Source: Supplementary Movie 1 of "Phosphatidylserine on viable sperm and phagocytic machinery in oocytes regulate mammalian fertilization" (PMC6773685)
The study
The authors study phosphatidylserine, a membrane lipid best known as an "eat-me" signal on the surface of dying cells, on mouse sperm. They ask whether it, and receptors that recognise it on oocytes, have any part in fertilization.

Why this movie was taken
It is part of the basic description of Annexin V staining on sperm. Sperm from the cauda epididymis of adult mice were capacitated for 90 min in TYH + BSA medium at 37 °C, then stained live for 15 min at room temperature with Annexin V-Alexa Fluor 488 (green). Annexin V binds exposed phosphatidylserine, and can also bind phosphatidylethanolamine. Sperm were placed in a 20 µm deep chamber slide and filmed on a Zeiss LSM880 confocal microscope. Single panel: green fluorescence over a grey image of the cells. An asterisk, added by the authors, may mark one sperm. No clock or scale bar is visible in the first and last frames; frame interval not known.

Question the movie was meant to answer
Where is the green label on the sperm, and do labelled and unlabelled sperm move or stay still?

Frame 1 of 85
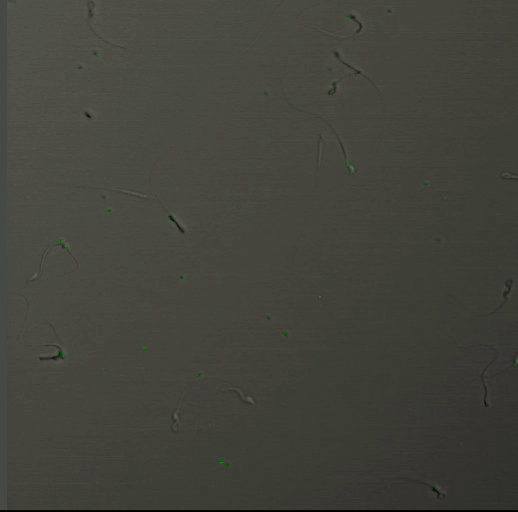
These mouse sperm, capacitated for 90 min, differ in how much phosphatidylserine they offer to Annexin V. Each cell has a hooked head carrying the nucleus and acrosome, a mitochondria-packed midpiece, and a long tail driven by dynein. A resting plasma membrane keeps phosphatidylserine mostly in its inner leaflet using ATP-driven flippases. In boar and stallion sperm, bicarbonate and cAMP drive lipid scrambling that exposes it on live cells [PMC8635755]. But a dying cell also exposes the lipid, and a ruptured membrane lets Annexin V reach the inner leaflet. Movement helps separate these cases, since beating needs ATP and a working axoneme.

At the start, Annexin V marks only some cells, and in different places. One sperm in the upper centre binds it over the head and neck, and another near the top edge carries it at its front end, probably also the head. Several others, including sharply bent ones, carry a compact patch along the flagellum. Those patches are possibly retained cytoplasmic droplets, which most mouse cauda sperm still carry [PMC3796460]. Other sperm, such as the pair near the bottom, show little or no label. Small labelled particles lie free among the cells, perhaps shed droplets or membrane vesicles. One frame cannot show which sperm are swimming; bent tails alone do not prove beating.

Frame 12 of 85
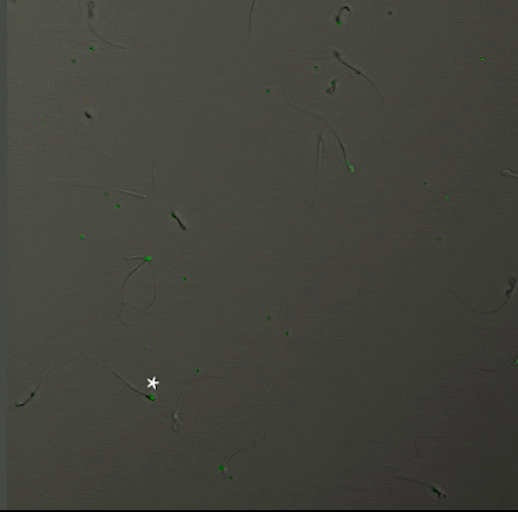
Exposed phosphatidylserine and working motility coexist in at least one sperm. The asterisked cell enters from the left with Annexin V concentrated on its head and swims head-first across the lower left, its flagellum curving differently as it goes. Its dynein motors must therefore still be fuelled by ATP, which argues against simple death as the source of its label. Local lipid scrambling during capacitation, or membrane change linked to acrosomal exocytosis, is possible, but no acrosome marker is shown.

A neighbouring hairpin-bent sperm also travels with a patch at its bend, but it is probably not alone. Three processes meet at the patch: a straight rod about one midpiece long, a thin tail, and a second, thicker flagellum with its own midpiece. This looks like a hairpin sperm with another sperm's head attached at the bend, so the patch could be a droplet or that second head.

Near the top edge, the front-labelled sperm swings its curved flagellum to different sides while its labelled end hardly moves; it is beating but tethered or circling. By contrast, the head-labelled sperm in the upper centre stays put with an unchanged flagellum. Motility does not track label in the other direction either: of the nearly unlabelled pair near the bottom, one swims while the other remains fixed, perhaps stuck or dead.

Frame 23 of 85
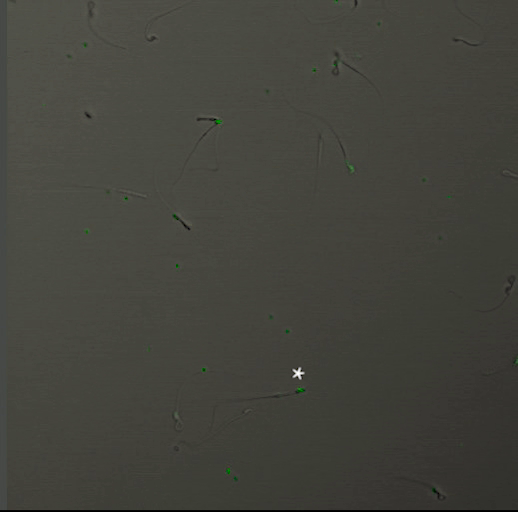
The asterisked sperm keeps swimming, and its exposed phosphatidylserine stays confined to the head, so the earlier coexistence of label and motility was not a brief coincidence. It weaves across the lower field as its flagellum arcs one way, straightens and then arcs the other, as expected when dynein activity alternates between sides of the axoneme. Nearby free particles only jitter, so bulk flow is not carrying it. A stable patch on a moving cell suggests local lipid scrambling or a membrane barrier limiting spread, though Annexin V binding could itself slow lipid mixing.

The hairpin pair also swims on toward the upper centre, with the patch leading. Two flagella trail from it, one thick and one thin, so the attached sperm may supply much of the thrust.

The swimmer of the bottom pair moves away from two labelled spots that keep their place, so these are free particles and the cell itself appears unlabelled. Near the top, a passing swimmer leaves the looped, patch-bearing cell shifted against its neighbour, a reminder that immobile cells can be moved passively. The head-labelled sperm in the upper centre remains stationary, so label still does not predict motility.

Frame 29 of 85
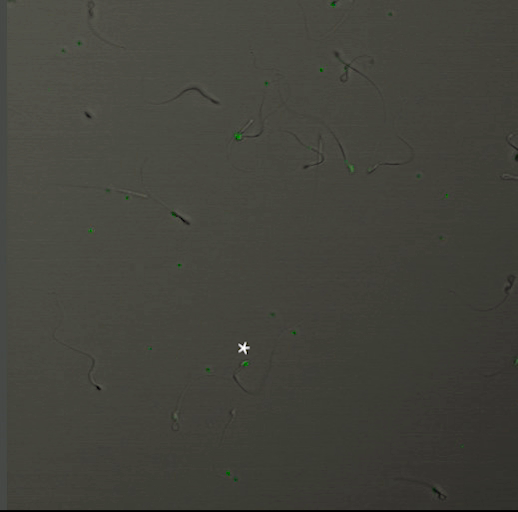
The asterisked sperm now turns sharply while keeping its exposed phosphatidylserine on the head. It had been heading across the lower field, but it reverses to point back the way it came, then its head swings round again as the front of the flagellum folds into a deep hook. Such a tight, lopsided bend needs strong dynein sliding on one side of the axoneme. In other work, capacitated mouse sperm bend this way when CatSper channels admit calcium, so this could be hyperactivation, although a few frames at unknown spacing cannot establish the beat pattern.

The hairpin pair changes outline while its labelled patch stays at the junction. The rod, probably the folded-back midpiece and head of the hairpin cell, stays short and mostly straight, while the thicker flagellum beside it straightens, zigzags and curves. The apparent opening is therefore mainly the attached sperm bending relative to the hairpin, not the hairpin unfolding.

Several sperm without clear label also swim, including one entering from the left, while the head-labelled upper-centre cell remains still. Motility therefore occurs with or without Annexin V binding, and head label occurs in both moving and motionless cells.

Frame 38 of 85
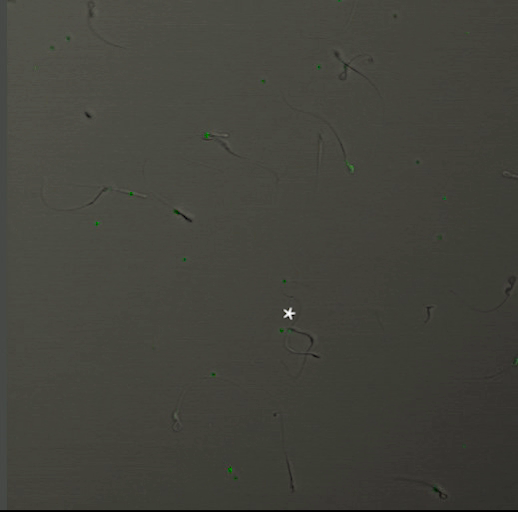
The asterisked sperm is still powered, but it now mostly turns rather than progresses. Its head points one way, then another, while the cell stays within about its own length of where it began and its flagellum shifts between nearly straight and strongly curved. Repeated turning with little net travel strengthens the case for hyperactivation, in which calcium-dependent asymmetric bending is known to trade straight progress for thrashing, though the frames are too sparse to resolve single beats.

Annexin V remains on its head through most of these turns, then looks faint as an apparently unlabelled swimmer crosses it. Head roll or a change of depth in the 20 µm chamber explains this more simply than sudden phosphatidylserine loss.

The hairpin pair likewise wanders with its patch attached. Its two flagella first splay to opposite sides of the patch and later bend side by side, while the short rod sticks out separately, which supports two joined sperm. Sperm with little or no label cross the centre and exit at lower left, while another enters from the left. The head-labelled upper-centre cell stays still, so the mixed relation between exposure and motility holds.

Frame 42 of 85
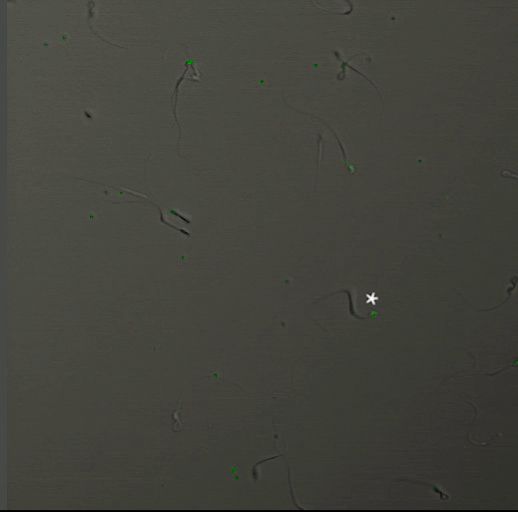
The asterisked sperm goes back to travelling, so its turning was a phase rather than a loss of propulsion. It moves to the right across the centre, head leading, with an S-shaped flagellum whose opposing bends suggest that dynein activity alternates along the axoneme. In other work, capacitated sperm can switch between thrashing and more progressive swimming, but the frames are too sparse to call that here.

Annexin V is again distinct on its head, which supports the earlier view that the faint label came from cell orientation or focus rather than lost phosphatidylserine. A spot near its head at the last note is a free particle that stays behind.

The hairpin pair advances toward the upper left with its patch in front. Its two flagella spread apart and then close together behind, and a head-like body sits beside the patch, so two sperm are probably pushing together. Swimmers without clear label also progress: one passes alongside a nearly stationary, patch-bearing cell, and another bends sharply near the bottom. The head-labelled upper-centre sperm remains still, so label alone still does not separate moving from immobile cells.

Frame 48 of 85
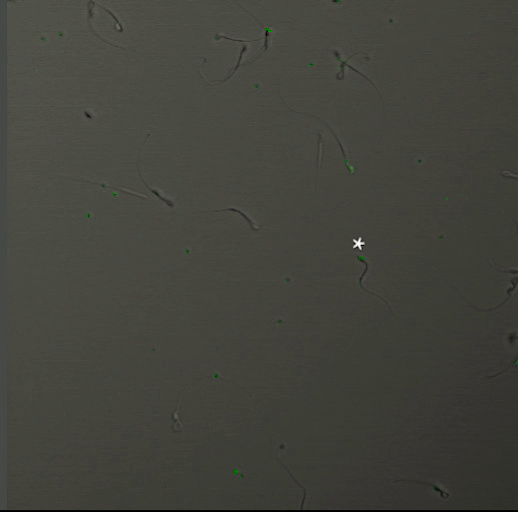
The asterisked sperm changes course, and it steers with the front of its flagellum. From its rightward path it folds the midpiece into a tight hook that points the head back. It then unfolds into an S-shape and advances upward, head first. One-sided dynein sliding followed by opposing bends would produce this, and again fits a switch between asymmetric and more progressive beating. Several neighbouring frames repeat the same pose, however, so the interval holds few real time points and beats or speed cannot be read. Annexin V stays on the head through the turn, so exposed phosphatidylserine survives strong flagellar work without visibly spreading to the tail.

The hairpin pair moves right and then upward, its patch still at the junction. The patch-bearing cell at left is overlapped by an unlabelled swimmer, then swivels in place and its label dims, probably through tilt or focus. Unlabelled swimmers enter or leave around it, while the head-labelled upper-centre sperm remains motionless, so label still does not predict motility.

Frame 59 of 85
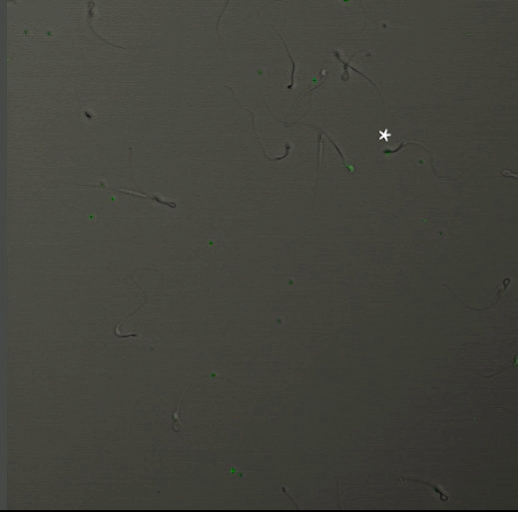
The asterisked sperm combines sharp steering with net travel again, so it still generates asymmetric force with phosphatidylserine exposed. It moves to the right and upward as its front flagellum hooks one way, then the other, and straightens. It then extends into an S-shape and swings left, heading back toward the stationary head-labelled cell but still short of it. Reversing bends require regulated dynein, and probably sustained ATP, though beat frequency is unresolved. Annexin V stays on the head but looks broad, then narrow. Because mouse sperm heads are flat, rolling probably explains this better than lipid gain or loss.

The stationary cell stays in place, but after holding one orientation through the earlier frames its labelled head turns by about 15 degrees as its flagellum shifts. This could be weak beating by a stuck cell, or drag from unlabelled sperm crossing its tail.

The hairpin pair leaves and re-enters at the upper edge and wanders along it, a thick flagellum on one side of the patch and a thin tail on the other, then is last seen clearly at the edge. An unlabelled sperm swims into the lower left, while the looped, faintly labelled cell near the top stays put.

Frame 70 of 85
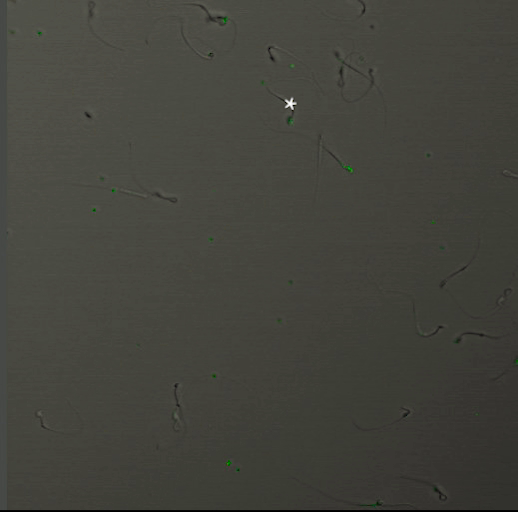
The asterisked sperm swims right past the stationary head-labelled cell, putting two head-exposing sperm in very different mechanical states side by side. It approaches that cell's head, overlaps its bent flagellum, points upward, then moves left and finally hooks its head back down. Its exposed phosphatidylserine stays on the head throughout. The two cells separate again, so Annexin V label on both does not make them visibly adhere, though in a 20 µm chamber they may have crossed at different depths. The stationary sperm's flagellum kinks where it is overlapped and its head turns roughly 10 degrees further, so contact with swimmers is probably moving it. It may be dead or stuck to the glass; without a viability dye, its label could mean lipid scrambling or membrane damage.

Other labelled cells move too. At the upper edge the hairpin pair probably reappears, and the front-labelled tethered sperm still swings its flagellum. Another cell enters along the bottom with label on its flagellum. Among several swimmers arriving from the right, one carries weak Annexin V on its head, so the asterisked sperm is not the only free swimmer that exposes the lipid there. Others, including one curving through the lower left, show no clear label. Vigorous flagellar work therefore still occurs with or without detectable Annexin V.

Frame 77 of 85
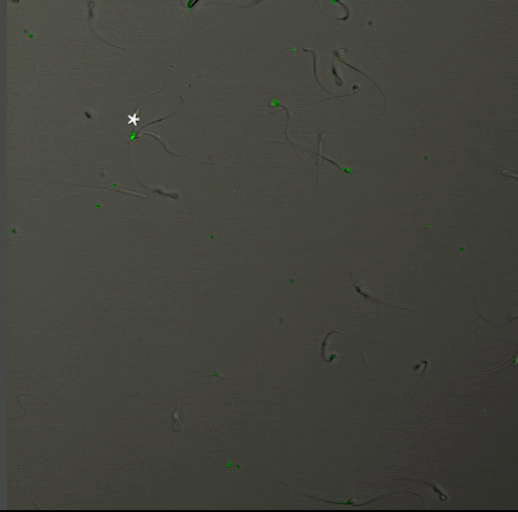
The asterisk probably changes cells in this interval, so it no longer follows one sperm securely. At first the marked sperm is a single cell, its labelled head trailing one gently waved flagellum, with a dark-headed unlabelled sperm beside it. At the same moment a separate group lies farther up and left: at least two midpieces converge on one strongly labelled spot. In the next image the mark sits on such a group, with several flagella meeting at a strong label, while a front-labelled sperm lies near the marked cell's former place. The simplest reading is that the group swam down and received the mark, and the original sperm stayed nearby as the single front-labelled swimmer. That the marked sperm joined the group cannot be excluded.

The group is therefore probably an existing head-to-head agglutinate, not one seen forming. The single front-labelled sperm then moves upward as its flagellum unfolds, so head exposure and motility still coexist.

The stationary cell's flagellum is deflected where that swimmer touches or overlaps it, and its head swings back and then farther round, as drag would do. The weakly head-labelled swimmer crosses leftward, and near the bottom a cell labelled along its flagellum shifts and changes its curve. Several unlabelled sperm swim on, so the mixed relationship persists.

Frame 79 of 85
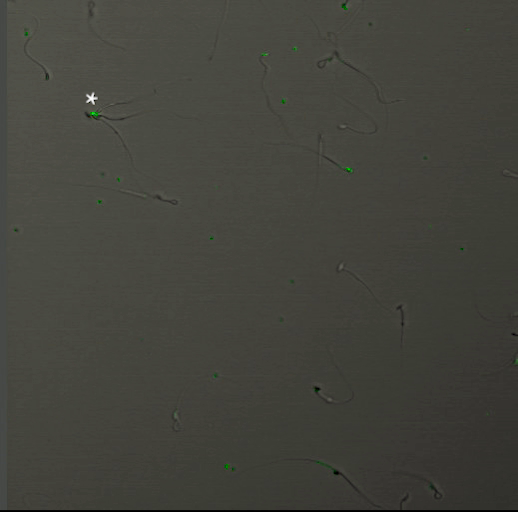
The marked group travels as a unit: its strong label has advanced farther left, and three flagella still converge on it after the shared move. Chance overlap in depth would more likely have come apart, so head-to-head agglutination is the better reading, although this is essentially one step. Sperm of many mammals stick together this way, including in medium used for in vitro fertilization [PMC7463926]. The flagella have changed curvature, so at least part of the group is beating, but they cannot show which cell provides the thrust, which heads carry the label, or whether exposed phosphatidylserine contributes to adhesion. The dark body now touching the cluster was already there, so it may be debris the group reached.

The single front-labelled sperm, probably the one marked earlier, also travels upward, its flagellum extending behind. Its Annexin V is now narrow, which head roll could explain, and a free particle remains near its old position. At the bottom, label runs about one midpiece length beside a head-like body, and an unlabelled flagellum leaves the other side, probably two sperm joined at the head; the labelled half arches upward. The stationary sperm's labelled head keeps its place and angle.

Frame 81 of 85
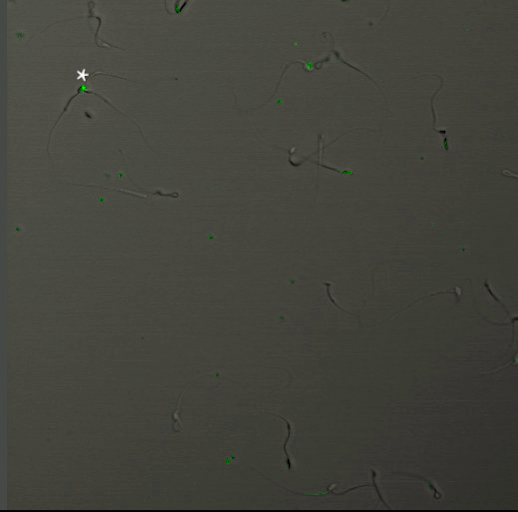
The sperm in the marked group are still travelling together, which strengthens head-to-head agglutination over chance overlap in depth. The labelled junction has moved upward. Two flagella still clearly meet there and a third starts close by, though its attachment point is hidden. The flagella now splay widely in different directions, so they probably pull against one another, yet the group retains enough dynein-driven thrust to move. The dark body stays where it was, confirming that it was not part of the group. Annexin V remains at the junction, but this does not show that phosphatidylserine causes the adhesion.

The single front-labelled sperm turns right with its label, its flagellum trailing in a curve, and reaches the looped cell near the top; contact is uncertain. At right, another swimmer has arrived with label near its front. The labelled pair at the bottom reverses its arch. The stationary sperm turns further in place as an unlabelled sperm crosses its flagellum, so drag may again be responsible. Exposed label therefore accompanies active flagella in several cells.

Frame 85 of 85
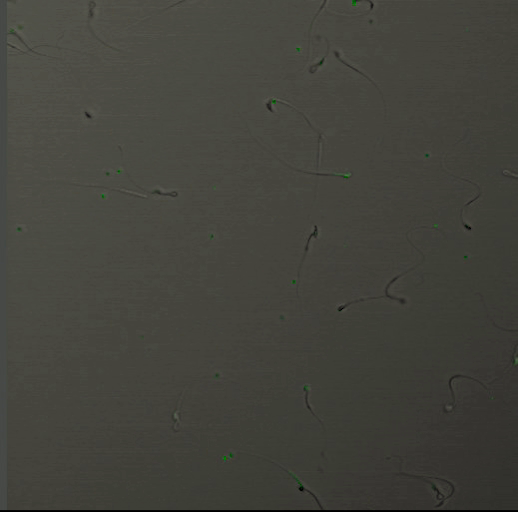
The marked group leaves the field at upper left with its flagella still trailing from the labelled junction, so the association lasts through another displacement and agglutination remains the best reading. The splayed flagella swing into a loose bundle, so their thrust is now better aligned, probably helping the group travel. At the end only these flagella remain at the edge; the spots there are free particles, so the label has gone out of view rather than been lost.

The single front-labelled sperm swims off upward, leaving the looped cell behind, so their apparent contact was not lasting adhesion. The weakly head-labelled swimmer in the lower centre turns and shows Annexin V at its head again, another motile, exposing cell. The labelled pair at the bottom bends again, while the head-labelled stationary sperm stays in place after turning about 50 degrees from its original angle.

Overall, sperm expose phosphatidylserine on the head while swimming or while held in place, and many unlabelled cells swim too. Death alone therefore cannot explain the label, although its cause and role remain untested here.

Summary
Capacitated mouse sperm swim because dynein, fuelled by ATP, bends the flagellum. Exposed phosphatidylserine, reported by Annexin V, marks only some of them. No clock is shown, so times are frame numbers; the 85 frames hold about 40 distinct images, too few to read beats. At frame 1, one sperm carried label on its head, another probably did at the top edge, others had flagellar patches, and several had little or none. By frame 12 the asterisked, head-labelled sperm was swimming. It turned with little net travel around frames 29–38, possibly through calcium-dependent hyperactivation, then progressed and steered through frames 42–70. Label stayed on its head, with changes in brightness best explained by rolling or focus. A hairpin sperm, probably with a second sperm attached at its labelled bend, also swam. Another head-labelled sperm held its place but turned about 50 degrees after frame 57. From frame 74 the asterisk sat on a group of joined sperm, which left the field by frame 85; the mark had probably passed from the single sperm to this group. Sperm without clear label swam throughout.

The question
The movie answers this clearly for individual sperm, but only partly for the population. Annexin V lies on the head of the asterisked sperm, which swims (securely followed in frames 6–72), weakly on the head of another swimmer (frames 70–85), and on that of a sperm held in place (frames 1–85). A front-labelled sperm at the top edge beats without travelling. Other sperm carry a compact patch on the flagellum; the swimming hairpin pair has one at its junction. A pair at the bottom has label along one midpiece (frames 68–85). Sperm without clear label also swim (frames 29, 48, 85) or stay put, as one of the bottom pair from frame 1 does. Label therefore does not predict motility. The movie gives no proportions, and without viability or acrosome markers it cannot say why phosphatidylserine is exposed.

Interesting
First, joined sperm shared labelled junctions: the hairpin pair, the bottom pair, and the group that travelled together (frames 72–83). This could be agglutination, perhaps favoured by altered head membrane. I am fairly confident of the association, but not of any role for phosphatidylserine, and the group was not seen forming. Masking the lipid with unlabelled Annexin V or lactadherin, and counting clusters against controls, would test it.

Second, the stationary labelled sperm kept one angle until frame 57, then swivelled as swimmers crossed or kinked its flagellum, once swinging back. Drag is the likelier cause, though weak beating of a tethered cell remains possible. Fast imaging with a viability dye, on non-stick glass, would separate these.

Third, the hairpin pair's patch stayed at the bend while both flagella changed shape. It may be a retained cytoplasmic droplet or the attached sperm's head; the movie cannot tell. Staining with a droplet marker, an acrosome marker and a membrane-impermeant dye would show which structure exposes the lipid and whether it is intact.

